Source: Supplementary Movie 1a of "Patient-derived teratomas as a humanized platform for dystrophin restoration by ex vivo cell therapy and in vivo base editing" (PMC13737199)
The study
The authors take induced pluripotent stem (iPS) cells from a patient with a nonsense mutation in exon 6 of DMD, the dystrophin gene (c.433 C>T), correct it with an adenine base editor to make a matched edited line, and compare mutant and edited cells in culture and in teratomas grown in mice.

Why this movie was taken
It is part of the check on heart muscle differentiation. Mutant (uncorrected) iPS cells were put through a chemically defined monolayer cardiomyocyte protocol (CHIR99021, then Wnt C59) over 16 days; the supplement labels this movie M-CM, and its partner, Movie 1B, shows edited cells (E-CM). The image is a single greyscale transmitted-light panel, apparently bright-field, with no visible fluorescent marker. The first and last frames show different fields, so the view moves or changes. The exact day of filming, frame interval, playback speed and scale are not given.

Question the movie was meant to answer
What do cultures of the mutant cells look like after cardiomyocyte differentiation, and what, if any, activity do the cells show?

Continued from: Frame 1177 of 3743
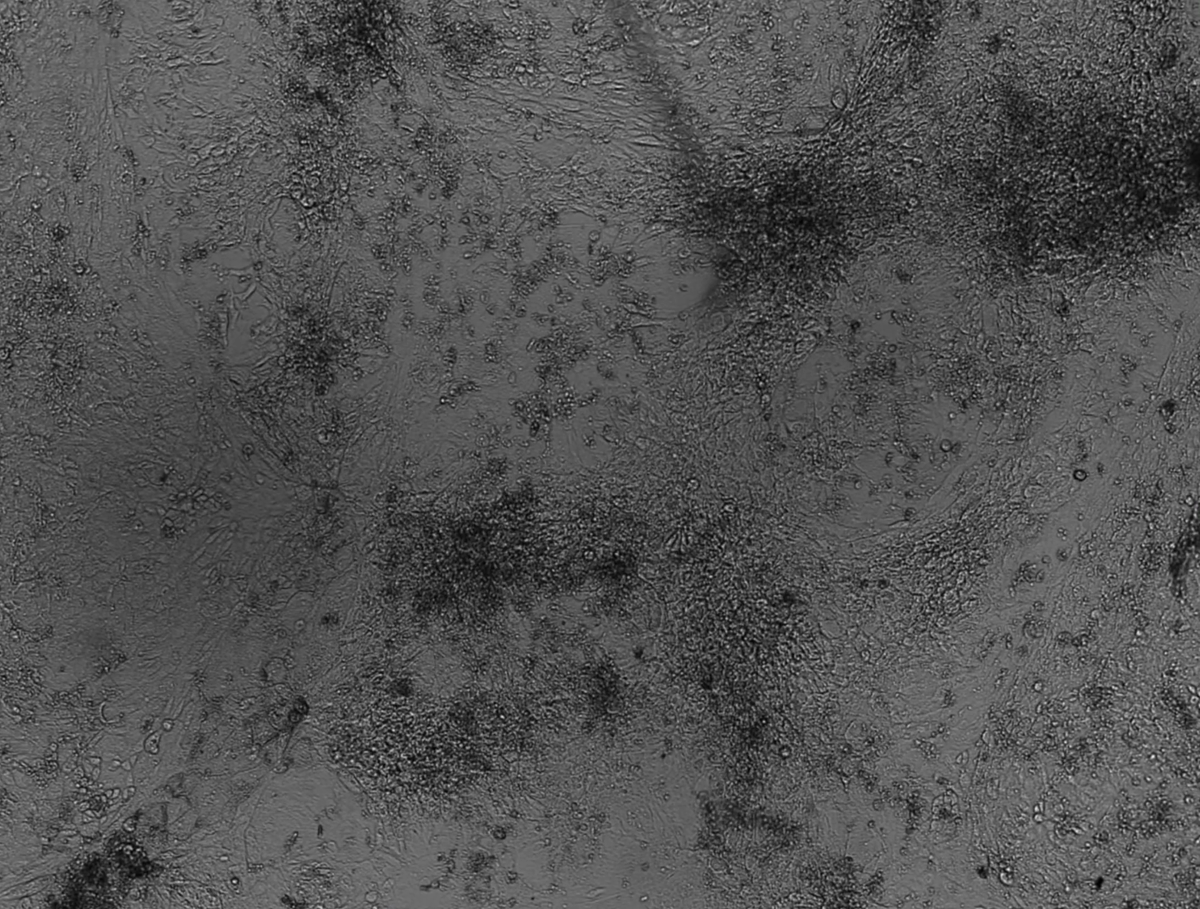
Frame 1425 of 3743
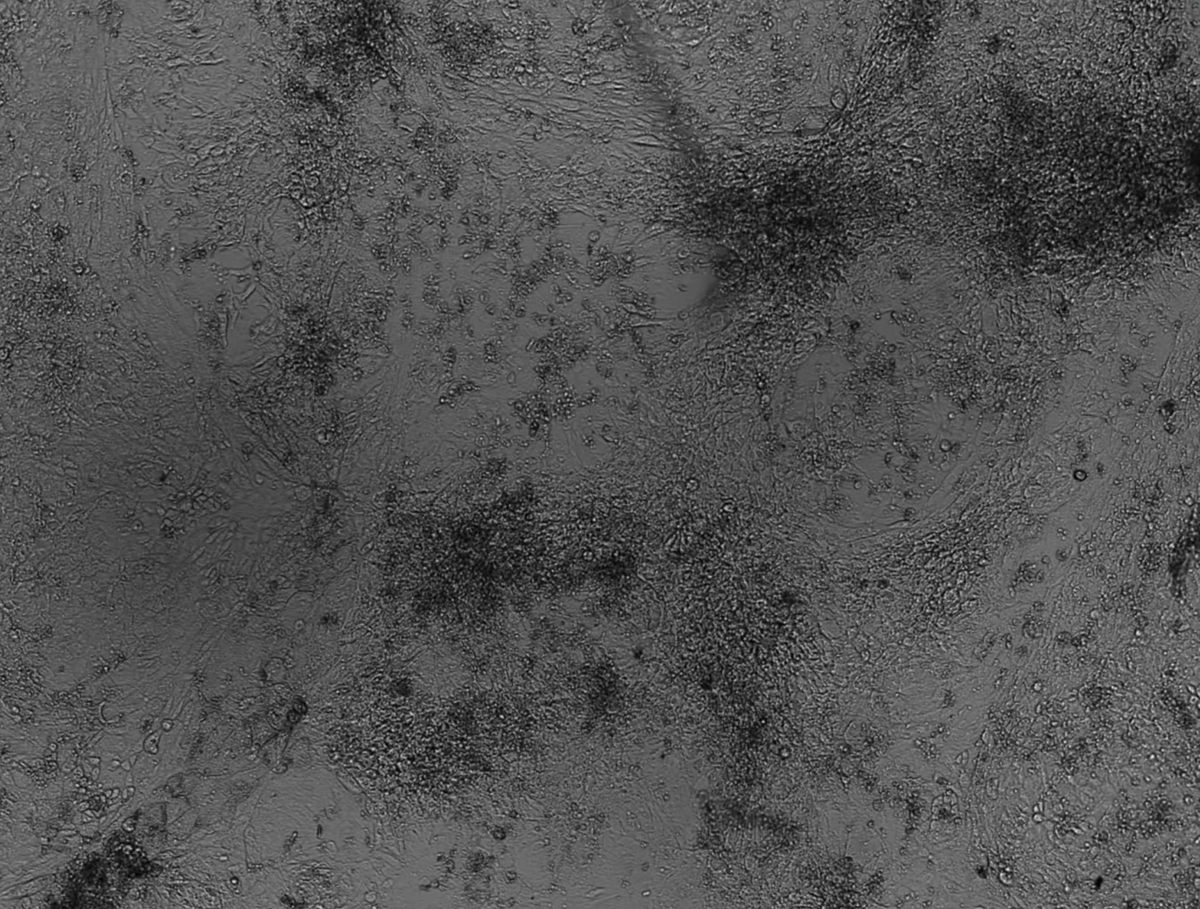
The mutant network rests between beats. The field is now almost still, and for about 250 frames the clumps, the lower ridge, the branching column and the cells fanned out from the small node neither shorten nor recoil. What displacement remains is a slow drift of about a micrometre, shared by tissue and loose bodies alike, as the view finishes settling.

This quiet is comparable to the pauses seen in the first field, so it is the ordinary resting phase of slowly firing cells. Between beats, calcium is probably low and cross-bridges largely detached, while pacemaker currents drift the membrane toward its next threshold. The fanned cells keep their alignment without twitching, so their shape reflects steady actomyosin tension and not a held contraction. In other work, iPS-derived cardiomyocytes from Duchenne patients fired spontaneously at about 18 to 22 beats per minute against 47 in controls (PMC6378185), so long pauses are not unexpected in mutant cells. This movie gives no frame interval or control, however, so whether these pauses are abnormal cannot be judged.

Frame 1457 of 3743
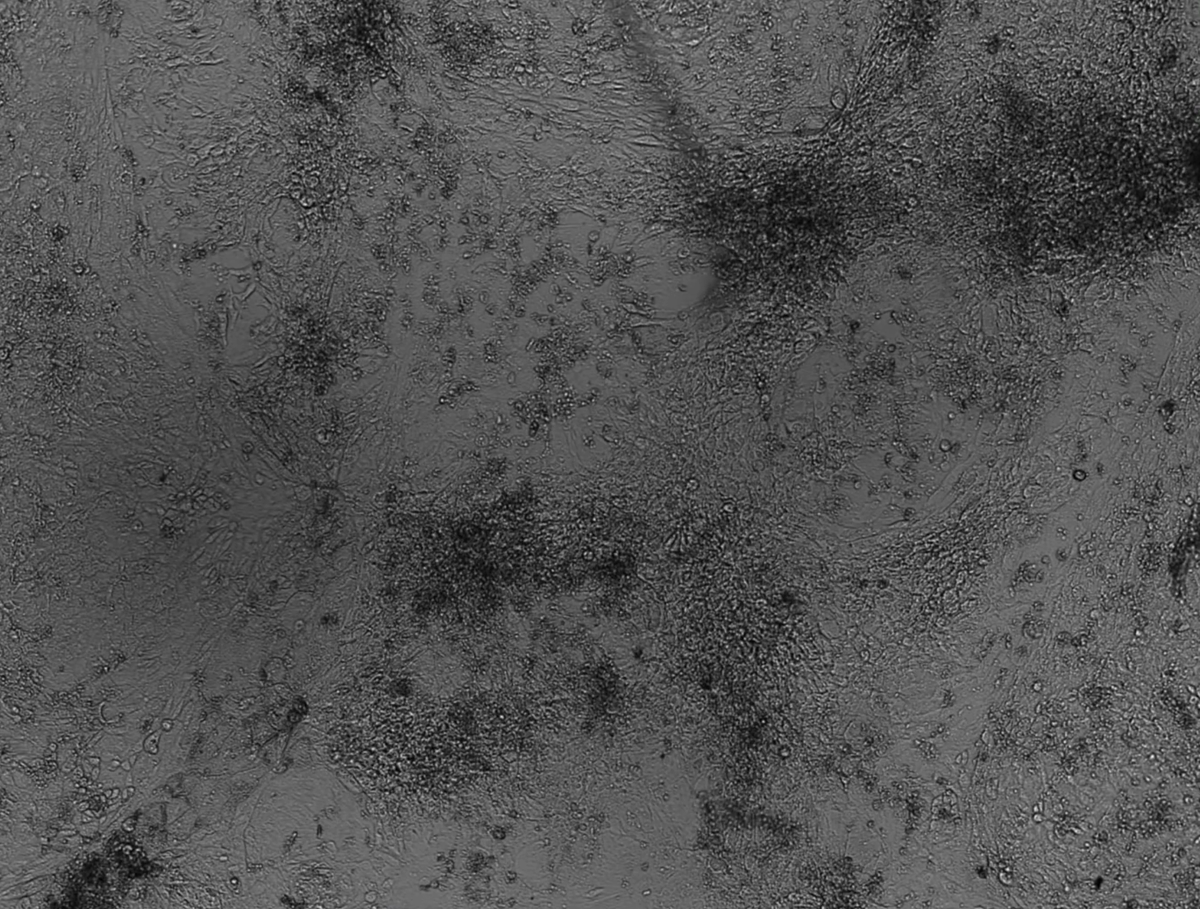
The mutant network beats again, fully and briefly. Contraction starts just after frame 1429, peaks near frame 1443 and has recoiled by frame 1457. The lower ridge and the packed patch below it each gather inward by about 4 µm on average, the curved cells are drawn toward the branching column, and the clump at the end of the anchored band moves toward the dense mass beside it. Cells in the thick tissue look rounder and more refractile at the peak. The far flat sheet and loose bodies on it barely move, which excludes stage movement.

The order within the beat is informative. The small node with fanned cells is well into its movement when the lower ridge, column and curved cells are only beginning, and it relaxes first as well. A shift of the whole cycle suggests excitation reaching that side first and spreading through the network, probably through gap junctions, since a purely mechanical tug would not let each mass shorten toward its own core. Calcium release and reuptake explain the rapid pull and recoil. The beat follows the last by about 280 frames, so the lower network is steadily active muscle.

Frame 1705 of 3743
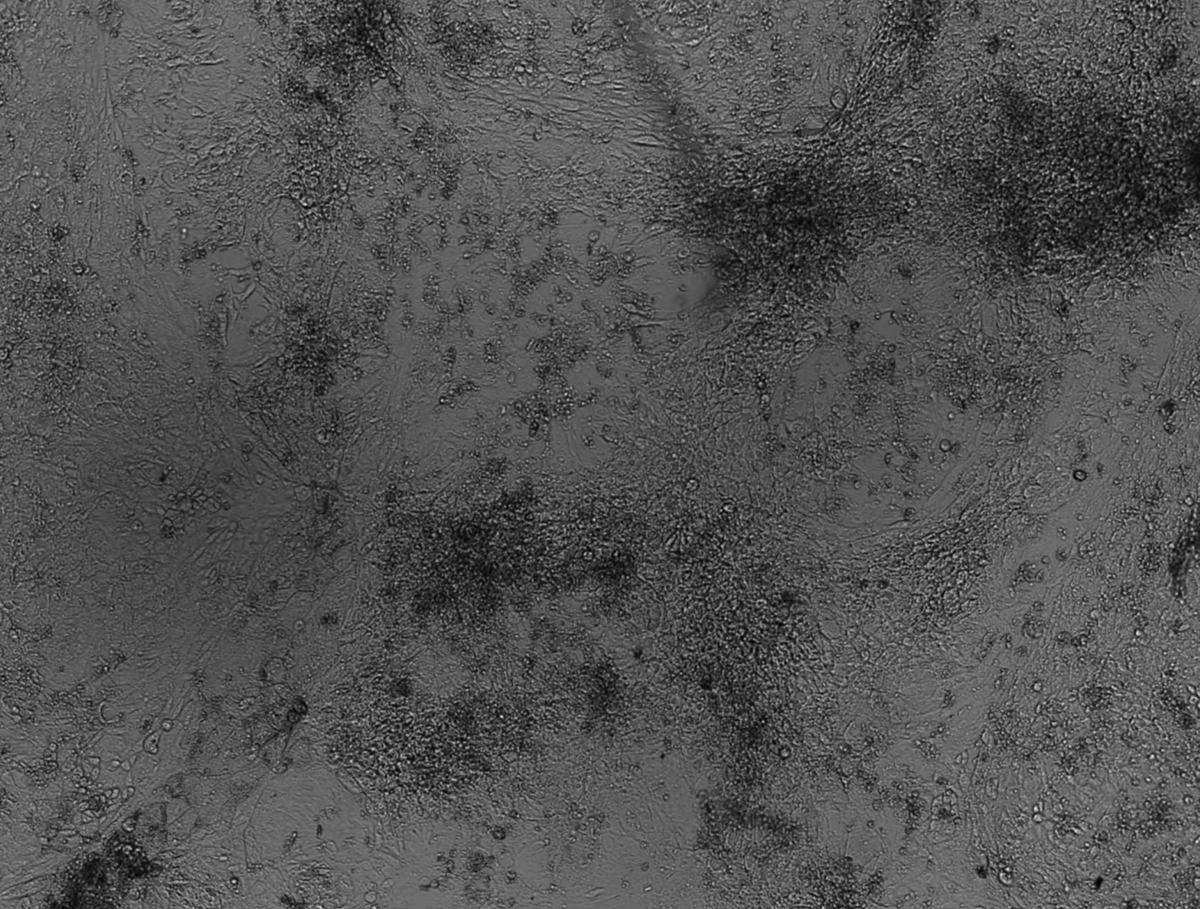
The mutant network rests through this interval, holding its relaxed shape between beats. The branching column, the packed patch beside it, the lower ridge and the curved cells bordering the thin, debris-strewn area keep their spacing throughout, and the upper clumps are equally still. There is no creeping shortening or lengthening, so recoil from the last beat was complete.

A pause of about 250 frames matches the one before it. This is what muscle with a slow, fairly regular spontaneous pacemaker should do: the whole network falls silent together because its masses share one excitation, then waits for the next. Separate pacemakers would probably have made different patches twitch at different moments during this stretch, and none does. Complete return to the same shape also means the matrix and cell junctions store and give back the strain elastically. The intact strands and attachments show no visible tearing, although membrane injury from contraction without dystrophin would occur at a scale this view cannot resolve.

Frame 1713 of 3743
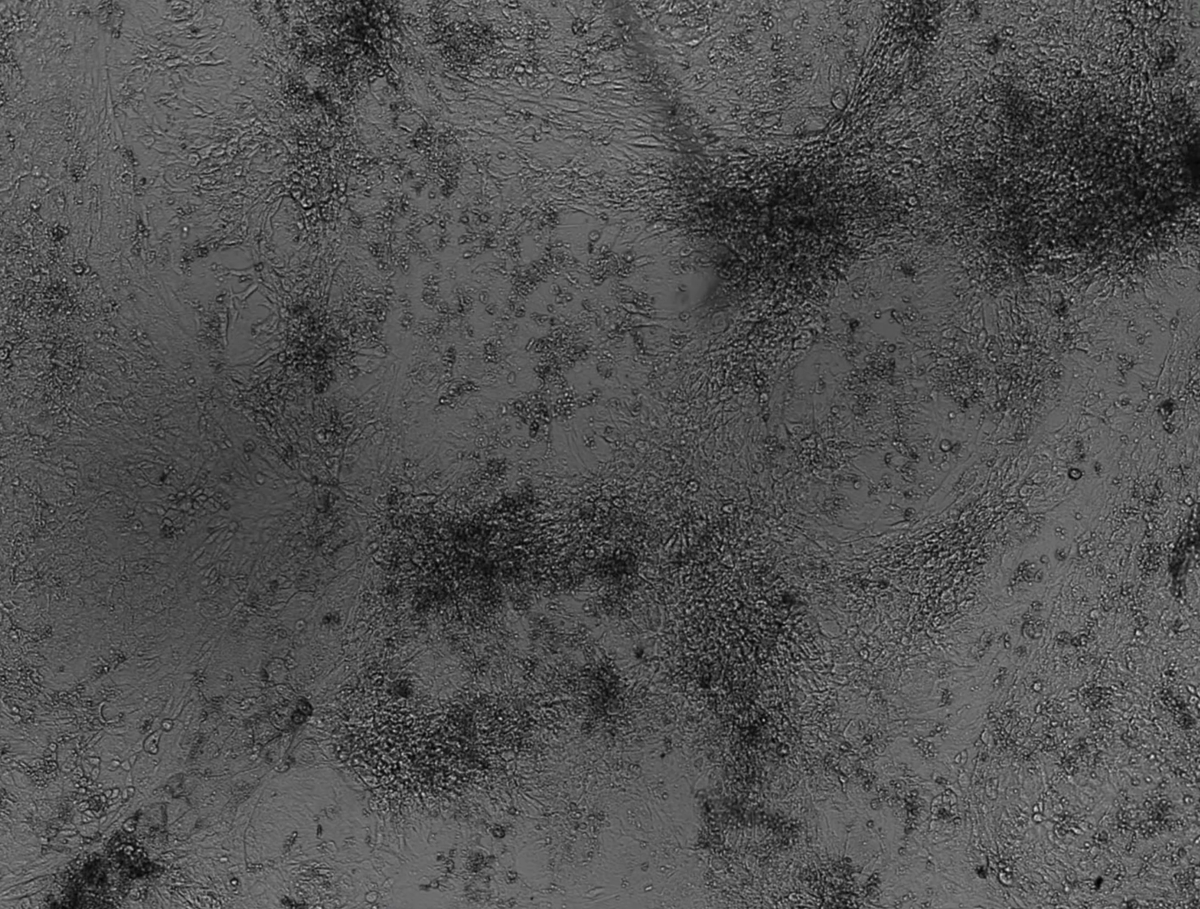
The mutant network begins another beat, about 270 frames after the last. The small node with fanned cells moves first; the lower ridge, packed patch, branching column and curved cells follow within a few frames. The near end of the lower ridge starts moving toward the ridge's core and the margin of the packed patch below pulls inward too. On the column's other side, a round body beside the curved cells is drawn back toward it. Loose bodies on the thin sheet stay put, and a focus change alone would not pull opposite sides together. The upper clumps, part of the first region, join in, so both regions share the beat.

This pull develops within eight frames, which fits calcium-triggered sarcomere shortening; passive flat cells beside it are simply towed along. The order repeats that of the previous beat, from the node's side toward the curved cells. A fixed sequence is what a wave of excitation from one pacemaker area would produce, probably through gap junctions, though only movement is seen here, not voltage or calcium.

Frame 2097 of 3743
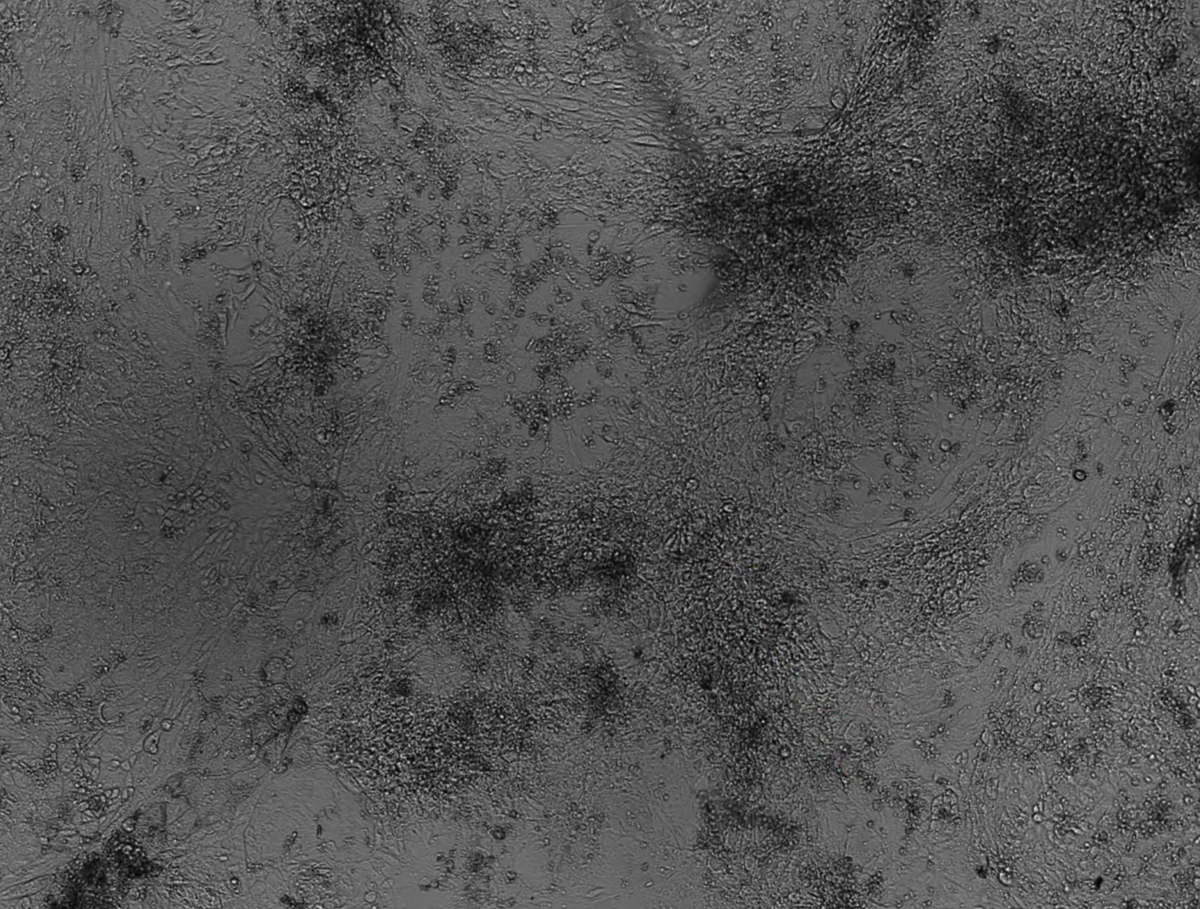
The mutant network completes its beat, rests, and beats again. The pull peaks just after the interval opens and has largely recoiled within about 15 to 20 frames: the round body beside the curved cells slips back outward from the branching column, and the margins of the packed patch and lower ridge spread out. Stillness follows until about frame 1985, when the same masses gather toward their cores, peak near frame 2003 and recoil by about frame 2017. Loose cells on the thin sheet hold their places.

The new beat retraces the last one almost exactly in direction and size, with typical moving tissue shifting about 3 µm. The node with fanned cells again leads and relaxes first. The interval of about 285 frames is close to the previous two, so this network fires fairly regularly while the field is still. As calcium is removed, cross-bridges detach and stretched matrix and neighbouring cells restore length. The upper clumps of the first region contract in the same beats, so the two regions are synchronous to within a few frames, probably through electrical coupling. The strands stay attached, with no visible tearing.

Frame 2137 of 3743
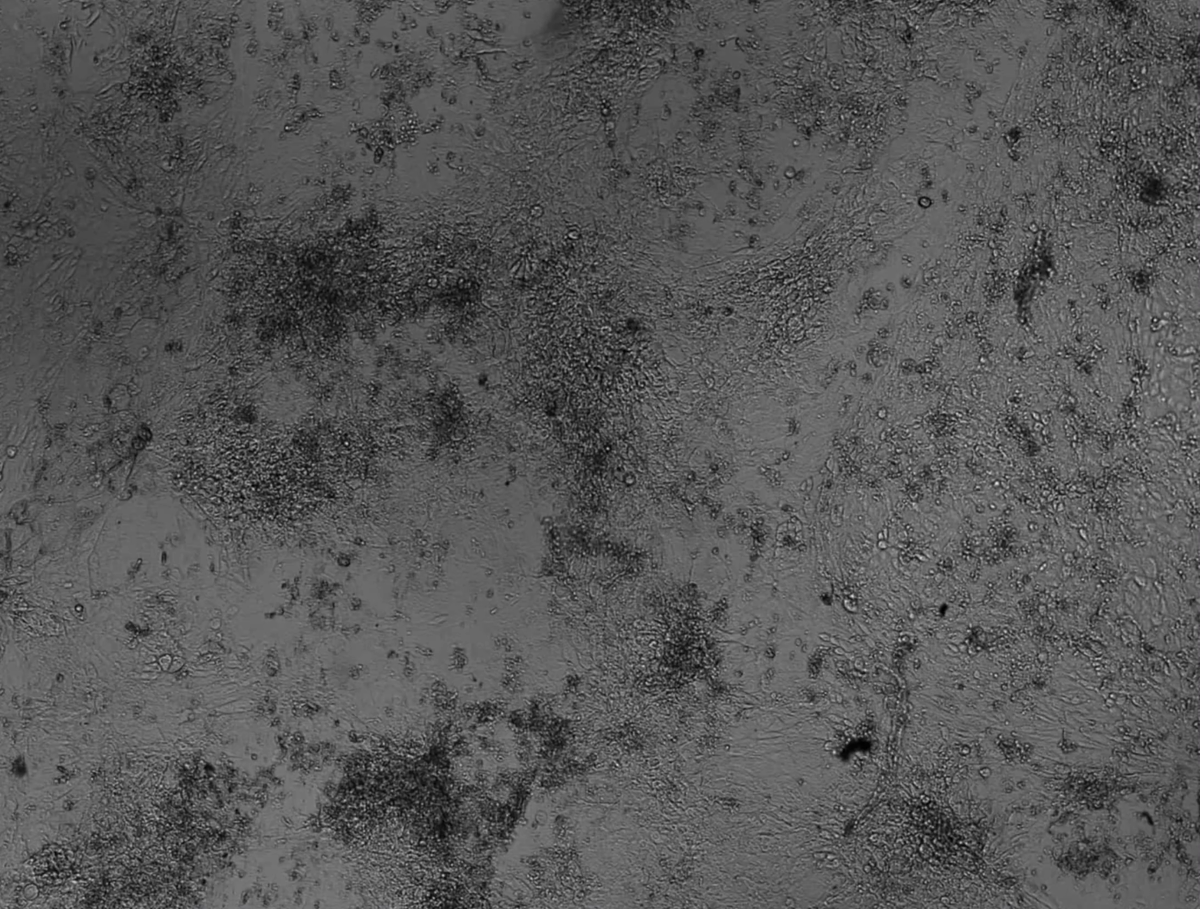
The mutant culture shows no readable beat here, because the field moves again: ridges, flat cells and loose bodies all travel together, and the move slows too late to test the newly exposed tissue.

The move shows that the contracting lower network has more thick tissue beyond it. The branching column narrows into a hooked end, and past it lies a compact clump set among elongated cells, then a larger mass that partly encircles a thin patch and has one strikingly straight margin. A further clump has cells fanning out around it and a narrow cord leading away. Straight edges and fanned cells probably reflect sustained actomyosin tension on shared matrix, which non-muscle cells can also generate. Flatter tissue alongside holds many small, rounded, refractile cells, possibly non-cardiac or dying.

Whether the beat spreads into these clumps is unknown: gaps of thin sheet separate some of them from the column, and flat cells there may or may not couple them electrically.

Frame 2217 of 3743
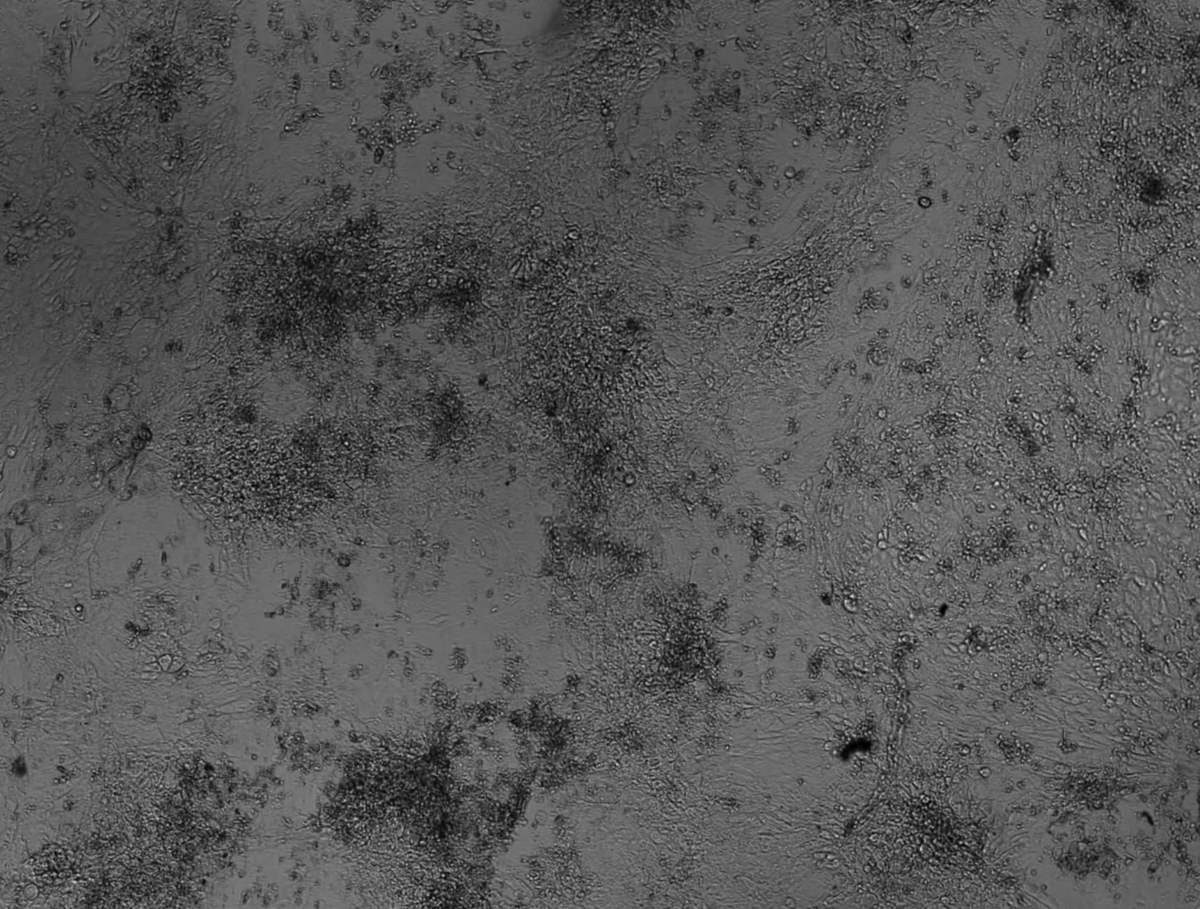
The newly exposed mutant tissue rests while the field holds still. The compact clump, the hooked end of the branching column and the mass around the thin patch keep their spacing from the surrounding cells, with no clear pull or recoil. The column, which has contracted repeatedly, is silent too. The still stretch lasts under 100 frames, well short of the roughly 280 between recent beats, so it falls within a normal pause and does not test whether the new tissue contains muscle.

A measuring arrow drawn briefly over the sheet, reading roughly 209 µm, sets the scale: the field is about 2 mm across, and the compact clump lies only about 100 µm from the column's hook, a few cell lengths. In rat cardiomyocyte cultures, fibroblasts have relayed excitation passively over gaps up to about 300 µm (PMC12909674), so the thin sheet need not isolate this clump electrically. Whether it does so here is untested.

